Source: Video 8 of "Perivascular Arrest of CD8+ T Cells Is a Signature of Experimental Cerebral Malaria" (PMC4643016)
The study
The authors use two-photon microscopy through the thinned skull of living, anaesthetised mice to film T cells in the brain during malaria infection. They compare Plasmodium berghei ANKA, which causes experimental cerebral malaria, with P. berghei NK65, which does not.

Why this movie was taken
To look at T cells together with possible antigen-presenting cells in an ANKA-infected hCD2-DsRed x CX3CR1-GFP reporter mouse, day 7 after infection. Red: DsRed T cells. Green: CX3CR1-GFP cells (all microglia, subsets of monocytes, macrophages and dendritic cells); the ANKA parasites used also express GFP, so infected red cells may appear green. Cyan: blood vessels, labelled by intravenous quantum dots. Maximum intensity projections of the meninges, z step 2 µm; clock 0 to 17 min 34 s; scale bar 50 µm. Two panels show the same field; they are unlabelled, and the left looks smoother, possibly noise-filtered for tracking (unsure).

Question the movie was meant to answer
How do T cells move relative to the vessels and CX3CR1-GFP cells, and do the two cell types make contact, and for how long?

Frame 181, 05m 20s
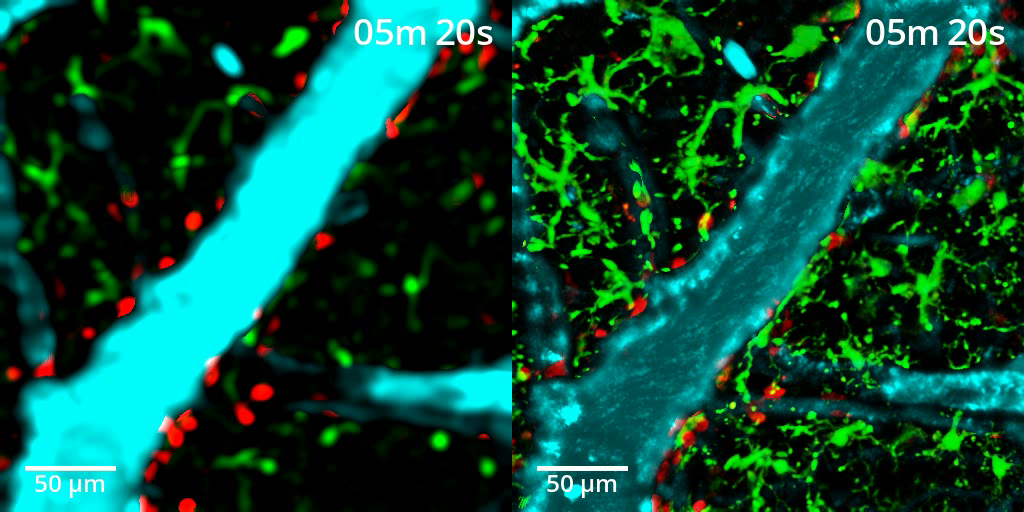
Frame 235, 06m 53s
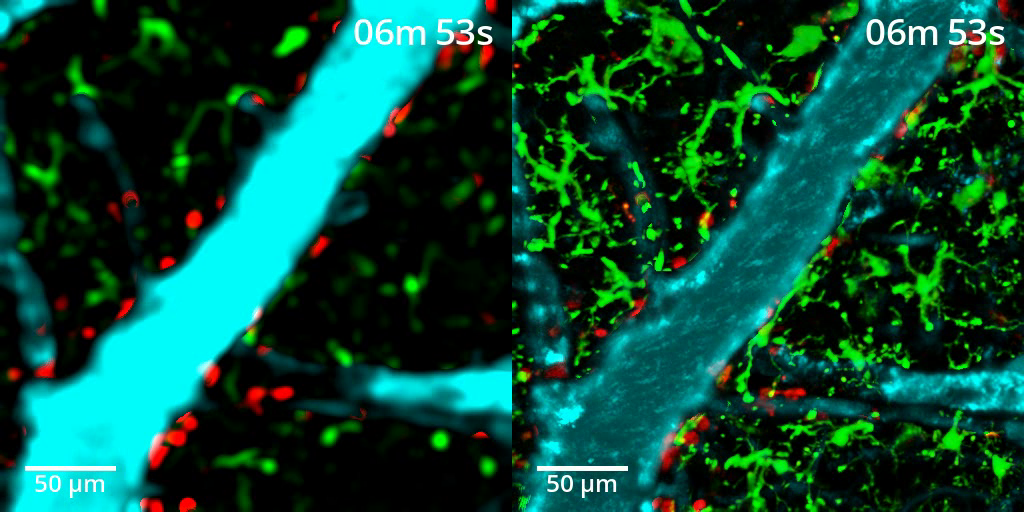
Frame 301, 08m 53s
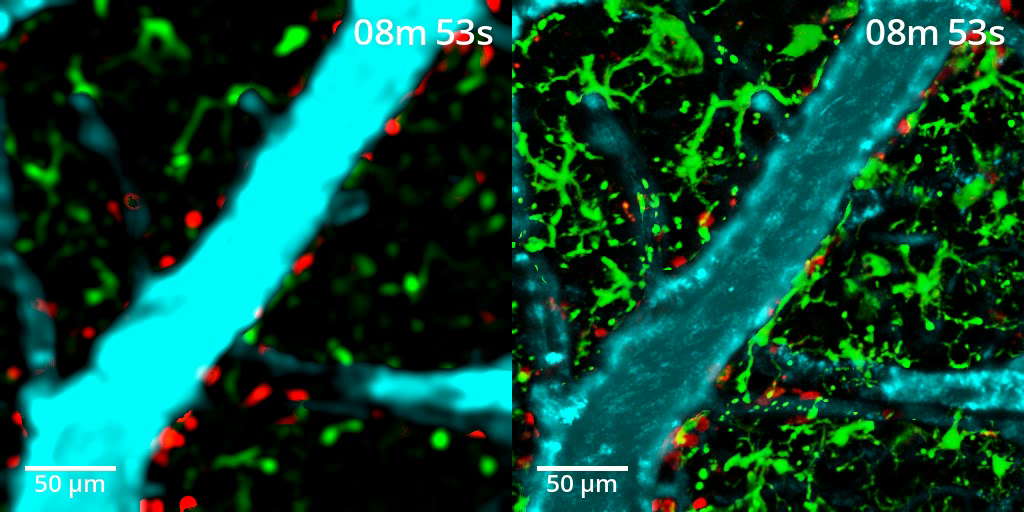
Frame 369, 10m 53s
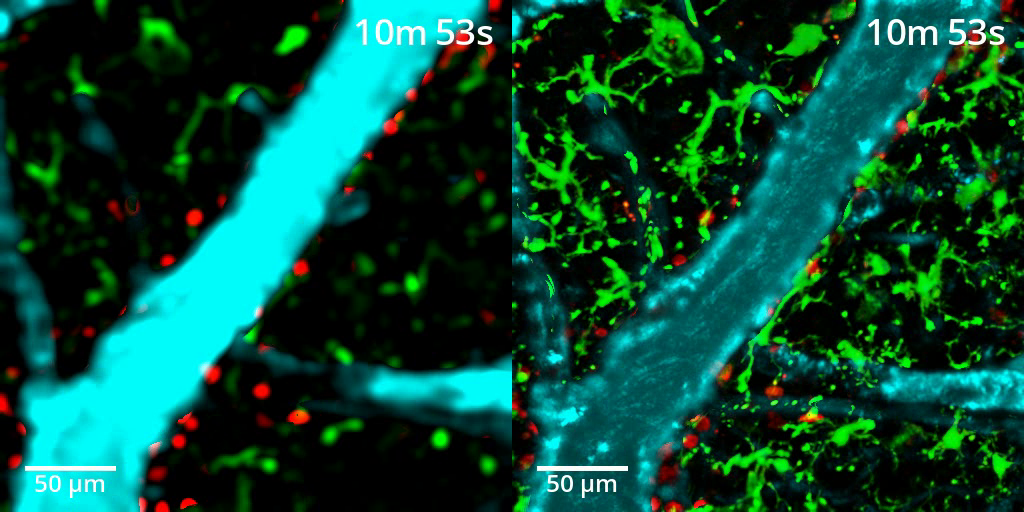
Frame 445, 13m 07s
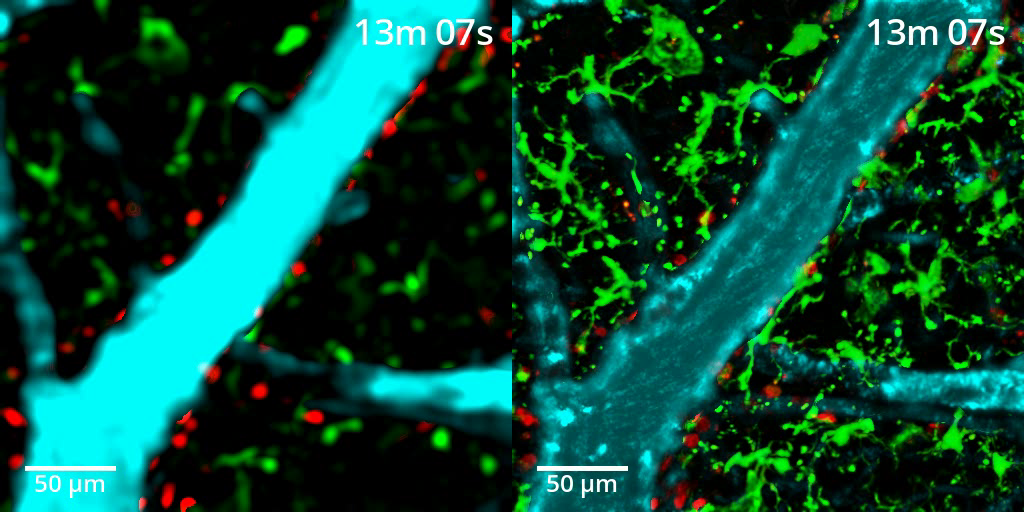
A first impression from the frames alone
Small vessels on one side gradually gain plasma signal during the movie. Seen: early on, the stretch between the large vessel and the bright vessel is nearly dark. It becomes visible from about 08m 00s and by 12m 53s appears as an almost continuous plasma-labelled vessel reaching the large one. A short segment farther along the flank also appears from about 05m 20s-06m 00s and stays. Inference: poorly perfused vessels may be reopening or gaining plasma, or tracer may be accumulating at their walls. A slow shift in depth or tilt could do the same. The T cells crawling along this vessel would then be patrolling one whose perfusion is changing.

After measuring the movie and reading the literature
Small vessels brighten slowly, cause probably focus drift
Two small bands of blood tracer beside a large brain vessel grow brighter over 17 minutes, but they were already visible at the start and made of fixed dots, so this is not evidence of blood flow returning; slow focus drift or tracer sticking to the wall are both possible.

The test that would decide this, adding up tracer through the raw depth stack, cannot be run: the movie is a projection. The cause therefore stays open.

What is seen is a real, slow and local brightening. In the right panel the upper small vessel and the flank segment both gain about 1.6-fold. Sixteen of 22 dim tracer tiles in the upper vessel rise steadily and 8 of 19 around the flank segment, but only 6 of 224 elsewhere, where 24 fall. What is not right is the description of a dark vessel that appears. The less smooth right panel shows it in the first frame; the left panel starts near zero and so turns a modest gain into an arrival.

Refilling with flowing plasma is not supported. The bands are rows of fixed dots whose pattern persists over the movie, whereas a smooth vessel and the large vessel change more. The same measure separates a static plug from flowing blood clearly in S4 and less well in S9. There is no clear front, although one stretch brightens later than the rest. I could not measure red-cell flow. The T cells in this area lie along a neighbouring vessel that fades.

Two explanations remain. Slow focus drift or tissue deformation is my first choice, at about one in two. S8 drifts by about 3 pixels, unevenly; the four other movies drift by 0.6 or less and show almost no steady rise. Fixed-looking green tissue changes too: 64 of 340 dim green tiles in S8 against 27 of 347 in S9. A green patch between the two segments brightens and an oblique vessel loses one end. Several results speak against it. Rises are concentrated in the granular bands, green tiles on the same flank go up and down equally (13 and 13 of 116), bright cell bodies and capillary arcs are steady, and small fluctuations in drift and brightness do not match.

Tracer collecting in fixed dots at the wall is the main rival, at about one in three. The local pattern favours it. Bright segments in S4, S6 and S9 do not grow, but they may not be the same kind of structure. In S5 one small vessel brightens with little drift.

The source figures and passages I read do not mention the change. The nearest paper opened reports restricted venous flow and perivascular leakage without complete occlusion. All this concerns one field in one mouse.

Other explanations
(1) Tracer building up in fixed wall-associated or perivascular puncta, about 35%. For: the rise is confined mainly to granular bands (24 of 41 tiles there, 6 of 224 elsewhere); texture is fixed (lag 1 to lag 70: 0.95 to 0.78, against 0.74 to 0.44 in the smooth lower vessel and 0.54 to 0.39 in the large vessel); late = 1.30 x early + 9.7, r=0.85. Against: 3 of 3 bright static or bright segments measured in other movies do not grow (S9 169.5 to 169.2, S4 140.9 to 138.6, S6 80.2 to 79.3), though these are brighter and may differ in kind; it does not explain vessels that fade. (2) Reopening or refilling, about 7%. For: the stretch beside the bright vessel rises a few minutes after the junction end; the S5 vessel. Against: tracer present from frame 1, fixed texture, no clear front. Red-cell flow could not be measured. (3) Changed cell or red-cell cover, or other, about 8%. Filtering does not cause the rise, since both panels show it, but it exaggerates it in the left panel.

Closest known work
PMC4256476 (opened by keyword, nearest): intravital ECM imaging; restricted venous flow, perivascular Evans blue leakage, no complete occlusion. Same disease and tracer next to vessels; different tracer, and no gradual gain along one small vessel in the passages read. PMC4102563 (opened by keyword): two-photon leukocyte imaging in ECM; says slowed flow is rarely accompanied by occlusion. PMC4643016 (source, opened): same movie, change not described in what was read. PMC3688552, PMC6206133, PMC3118350 (not opened, search openings only): constriction and impaired pial perfusion in ECM. What would be left as new is minute-scale build-up of quantum dots in fixed puncta on selected vessels, and that is not shown here.

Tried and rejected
Frame-difference detection of time points failed on a 60-frame periodic pattern; even 7.5-frame spacing used. First tile analysis crashed, redone. My earlier argument that rises and falls are balanced across the field is withdrawn: split by place, rises cluster in the granular bands. Transient green as a flow measure rejected because microglial processes overlap. GFP plane fit was weak. Detrended drift-brightness correlation found no link for the upper vessel, although it did link two parts of the lower vessel (0.47). Control for fixed against flowing texture: S4 plug 0.86, S4 lumen 0.04; S9 separates less well, 0.91 against 0.64 at lag 1. Green bleeding into blue does not explain the changes elsewhere (r=-0.30).

